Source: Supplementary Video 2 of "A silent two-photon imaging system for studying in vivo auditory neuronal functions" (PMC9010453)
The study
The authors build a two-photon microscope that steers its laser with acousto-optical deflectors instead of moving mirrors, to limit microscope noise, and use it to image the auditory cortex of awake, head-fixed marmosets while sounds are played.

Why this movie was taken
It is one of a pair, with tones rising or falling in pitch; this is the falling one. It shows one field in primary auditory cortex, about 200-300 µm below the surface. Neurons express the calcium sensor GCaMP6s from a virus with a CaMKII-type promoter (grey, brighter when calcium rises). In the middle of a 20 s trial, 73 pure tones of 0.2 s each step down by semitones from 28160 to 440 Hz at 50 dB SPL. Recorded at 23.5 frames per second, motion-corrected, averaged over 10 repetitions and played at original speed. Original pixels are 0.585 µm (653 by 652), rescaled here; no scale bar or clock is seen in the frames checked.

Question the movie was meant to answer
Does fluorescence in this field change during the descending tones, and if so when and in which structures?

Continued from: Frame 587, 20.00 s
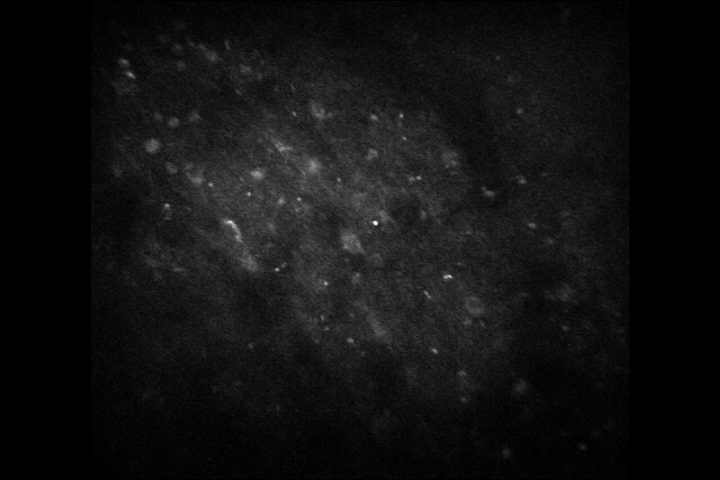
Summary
Excitatory neurons in A1 receive sound-driven input; spiking admits calcium, which GCaMP6s reports in somata and neurites over about a second or more. After a start-up artefact (0-0.14 s), the tissue settled to rest by about 1.6 s. From about 2.5 s neurons and neuropil brightened across the field, by about 20% at 3.5 s. Two probable neurons beside the round dark patch then surged, peaking at 4.5-4.6 s at about three times and more than twice their resting signal, and decayed over some 3 s. The curved strand, probably a neuron's rim, rose by about 44% at 6.0 s, and a forked neurite appeared at 6.0-6.4 s. A second field-wide wave peaked at 8.0-8.2 s, led by the ring-shaped neuron (about 39%), and faded by 9.6 s. The field then sank about 8-12% below its starting level until a small third rise near 14.4 s, and ended about 7-9% below it. Recovery fits reduced spiking and calcium clearance; the deficit may combine suppression and bleaching.

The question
Yes. Fluorescence changes widely, first from about 2.5 to 6.5 s and again from about 7 to 9.5 s, in somata, neurites and diffuse neuropil, with the largest changes in the pair beside the dark patch. The rising-tone movie of the same field reverses the order: its larger neuropil wave comes near 12.3 s and the pair peaks near 15.7 s. Pairing the two movies, and assuming equal delays in both, places the pair near 17 kHz and the second wave near 6-7 kHz, with tones starting around 2.3-2.5 s. Pitch rather than time in the trial or adaptation alone therefore drives these responses. The neuron beyond the oblique process mostly follows the neuropil, and I claim no separate response for it. Onset is not marked, and averaging hides trial variability.

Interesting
1. The forked neurite activates without an identifiable soma, in both movies. It could be an axon bringing in sound-driven input, so its tuning may not represent local cells. I am fairly sure of the activity, unsure that it is an axon. A volume stack or sparse labelling could trace it to its soma.

2. The field sinks below its pre-tone level during the lower tones here, and also during the low tones that open the rising sequence, before recovering there. Suppression by non-preferred tones would explain this; bleaching explains part of it here, but not a fall that reverses. I am moderately confident. Single low tones in random order, with a static second fluorophore, could test it.

3. Some round bodies, such as the one near the field's edge, look filled rather than ringed and dim steadily, by about 16% over the trial, with no tone response. In other work, sensor overexpression can fill nuclei and disturb calcium responses; out-of-centre cuts, non-responsive healthy cells or autofluorescence are alternatives. My confidence in the cause is low. Depth stacks, nuclear staining and spectral imaging could test it.

